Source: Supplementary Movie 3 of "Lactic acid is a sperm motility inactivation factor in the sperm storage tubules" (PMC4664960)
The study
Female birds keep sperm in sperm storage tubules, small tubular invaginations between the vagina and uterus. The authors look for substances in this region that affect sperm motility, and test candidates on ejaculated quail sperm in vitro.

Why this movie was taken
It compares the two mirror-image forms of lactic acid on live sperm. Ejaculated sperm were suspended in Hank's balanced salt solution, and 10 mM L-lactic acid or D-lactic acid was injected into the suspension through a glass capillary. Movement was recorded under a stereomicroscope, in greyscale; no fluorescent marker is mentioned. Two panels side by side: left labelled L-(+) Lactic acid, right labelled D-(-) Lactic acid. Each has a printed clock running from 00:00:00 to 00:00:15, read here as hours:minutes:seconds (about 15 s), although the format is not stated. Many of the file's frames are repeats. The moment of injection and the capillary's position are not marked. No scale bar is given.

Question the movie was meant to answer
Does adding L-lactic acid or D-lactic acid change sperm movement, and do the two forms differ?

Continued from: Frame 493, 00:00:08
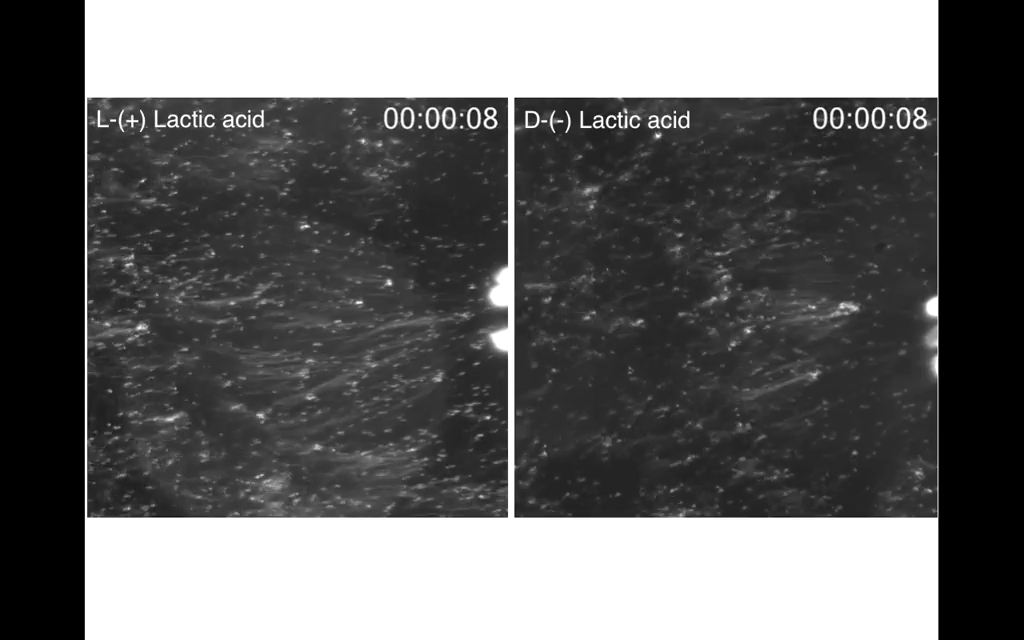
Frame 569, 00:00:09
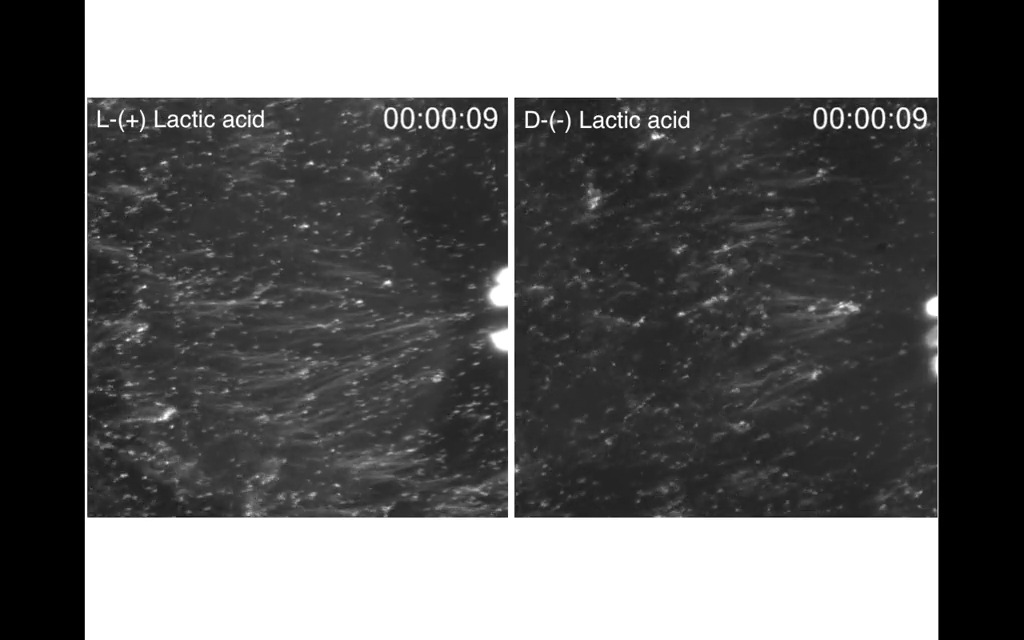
Sperm keep stopping farther from the mouth on both sides, and the L-side zone is now pulling ahead. About nine in ten points near each mouth hold. On the L side most also hold in mid-field, so the still zone reaches about 60% of the way across. On the D side it reaches roughly 40%, and beyond that sperm rearrange as before. Faster delivery or a stronger effect of L-lactic acid could each cause this.

Farther from the L mouth, a loose group condenses step by step into a bright clump with a faint tail pointing away from the mouth. Sticky heads or mucus-like strands snagging passing sperm could do this. Nearby, another held group loosens, and one small cluster disperses.

On the D side, the original wedge stays anchored while the second spreads from a compact bundle into looser threads. A new spray appears near the top, and the mid-field cluster breaks into oblique rows. Straight threads therefore now reach a wider part of the D suspension. Similar threads with both acids suggest the same response, probably acidification slowing dynein, but beating itself is not resolved.

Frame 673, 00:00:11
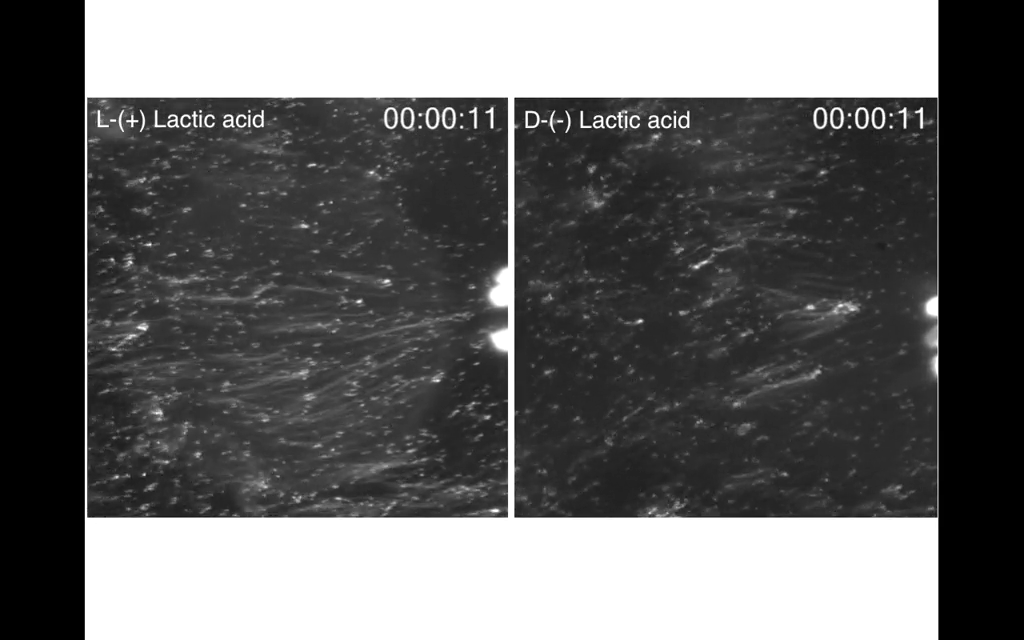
Most sperm in the inner L field have now stopped, and the D side shows the same arrest over a shorter distance. On the L side, eight to nine in ten points hold their places out to about half the field's width, and stillness begins to reach beyond that. Another point settles beside the one at the fan's upper edge midway through and stays, and a small group at the far edge does the same. Threads still trail away from the capillary mouth, as resting tails laid straight by flow would.

Farther out, the recently condensed L-side clump shrinks to a faint cluster over about two seconds as its tail shortens. Its binding was therefore loose and reversible.

On the D side, the original wedge stays anchored while the second draws back into compact parallel strands and the mid-field cluster gathers into a short oblique row. Single sperm between the wedges also hold: over eight in ten points do so in the part nearer the mouth, and the still zone reaches about half the field's width. In the far half, D-side sperm still rearrange. L therefore covers more ground than D, but this side is sparser and had different flow from the start, so an L-specific effect remains only a possibility.

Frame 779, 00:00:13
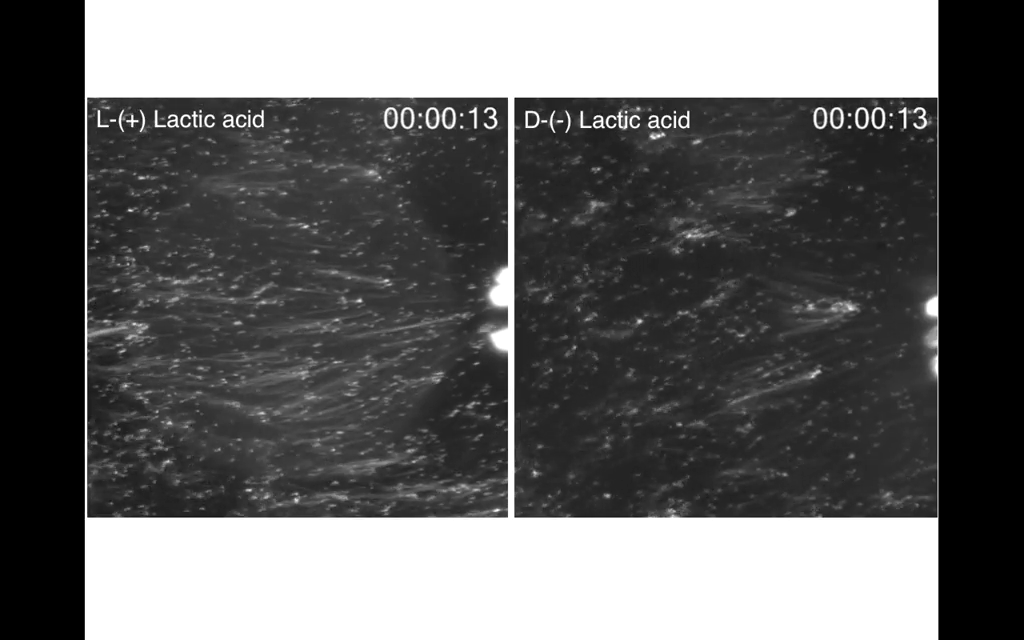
On the L side, stopped sperm now extend across most of the field along the line of the mouth, and the outflow probably lays their tails in order. At the far edge, the small group that recently settled keeps its head end fixed as threads behind it lengthen, brighten and swing toward the line of the mouth; its head end then loosens. Faint threads also trail from sperm nearer the top. In the lower far corner, where sperm still rearrange, two hazy groups drift and disperse within about a second, so these were loose, passively carried material.

Most heads in the L-side fan still hold, although one bright point fades late, so even long holding can end.

On the D side, both wedges stay anchored and the second narrows into a thin, straight bundle. The mid-field row condenses into a flatter clump, and the upper spray strengthens. Nearly nine in ten points close to the D mouth hold, and stillness is gaining at mid-distance, while the far half keeps moving. Both acids therefore quiet sperm from the mouth outward, L over a larger area. Different delivery, sperm density or a real difference between the forms could each explain that gap.

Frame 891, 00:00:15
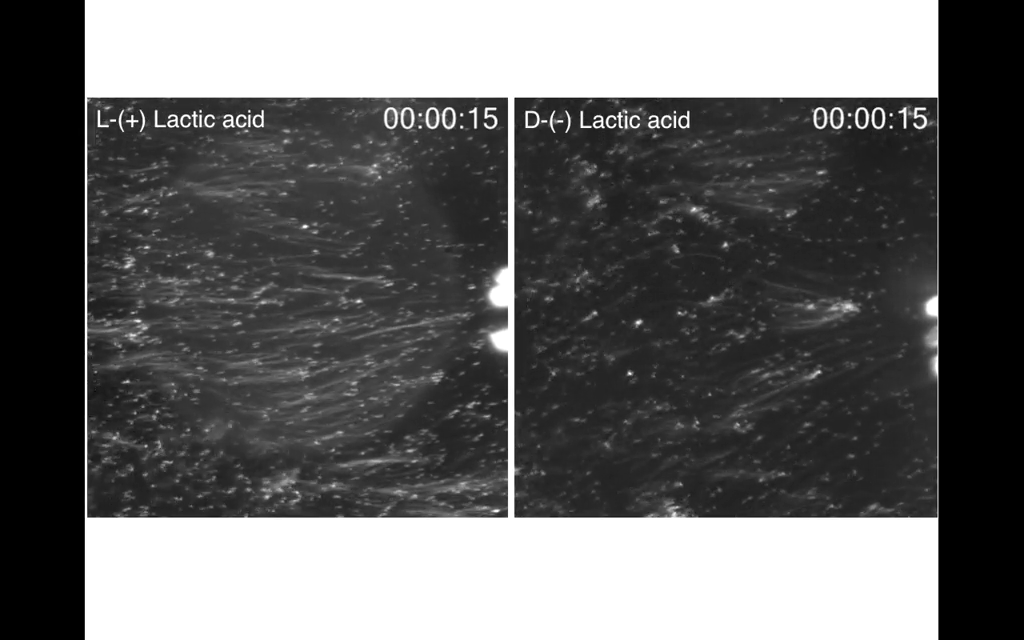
Lactic acid has by now probably stopped most sperm in the L-side stream and those in the inner half of the D field. On the L side, outflow continues: a faint hazy body leaves the area near the capillary mouth and drifts down and away across the fan, slowing as it goes. Eight to nine in ten points in the inner L field hold their places beneath it. Swimming against the current could hardly hold so many cells this precisely, so they are probably stopped and resting on or stuck to the dish, where flow is weak.

The thread fan fills a rounded, hazy zone with a distinct rim. Beyond its lower far edge sperm keep rearranging, but on the side toward the mouth they are still even outside the rim, so the rim does not simply mark where the acid acts.

On the D side, the original wedge holds, the second loosens into separate threads and the mid-field clump breaks up. One bright sperm or clump settles. A comparable still zone has formed here too, without the hazy rim: it covers about two-fifths of the field, against nearly two-thirds for L. Both forms are thus followed by arrest, but delivery was not matched, so the movie does not prove that they differ.

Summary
Quail sperm swim by dynein-driven flagellar beating. In other animals dynein is inhibited below its optimal pH and acidic surroundings keep sperm quiescent (PMC5898264). Here ejaculated sperm meet lactic acid delivered through a capillary, probably the bright bodies at each panel's edge. At first both suspensions mostly rearrange, with about a third of the visible points holding still. From about 1.2 s, D-side hazy masses stream away from the mouth and cross the field by about 3 s. Around 3–4 s, sperm next to the mouth begin to hold their places, and by 6 s about four in five do so on both sides. This still zone then spreads outward. By 9 s it reaches about 60% of the field's width with L and about 40% with D; by the end it covers nearly two-thirds of the L field and about two-fifths of the D field. Beyond it sperm keep moving. Inside it, straight, fine threads appear, fanning across the L field and trailing from wedges and an upper spray on the D side. They are probably the tails of stopped sperm, laid downstream by the outflow.

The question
Largely yes for the first part: both acids are followed by a loss of sperm movement that starts at the capillary and spreads over seconds, as an arriving inhibitor would. Flow alone explains it poorly, because fluid crosses the D field seconds before most sperm there stop, and far sperm keep moving. The study's other films support the reading: sperm quieted by an oviduct extract lie still with straight tails, sperm in plain Hank's solution keep bending, and quail axonemes stripped of membrane slide vigorously at pH 7.4 but little at pH 5.4. Arrest with both mirror forms fits a general acid effect rather than one needing an L-specific enzyme. The L zone spread faster and farther, but delivery, flow and sperm density were not matched, so a difference between the forms is not shown. Without an acid-free injection, and with no beat resolved, inhibition is likely rather than proven.

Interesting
1. The still zone has a moving boundary, which suggests that sperm respond once acid passes a threshold. I am fairly confident of the spread, not of the threshold. Inject acid with a pH dye, then pH-matched hydrochloric acid, neutral sodium lactate and plain solution at the same flow; if pH is the cause, only acid should quiet beating. The same test would show whether L truly acts farther than D.

2. The L-side hazy zone has a sharp rim by about 8 s, but sperm on the mouth side are still even outside it. The rim may mark a boundary between fluids or haze above the dish; I am unsure. Bead tracers and focusing through depth would separate these.

3. Stopped sperm are not washed away, and the D-side bundle faces the outflow from about 2 to 15 s. Heads may stick to glass or to seminal material. Compare coated dishes and washed sperm. High-speed, high-magnification imaging would show whether tails stop before they straighten, and washing out the acid would show whether beating resumes, as reversible storage requires.

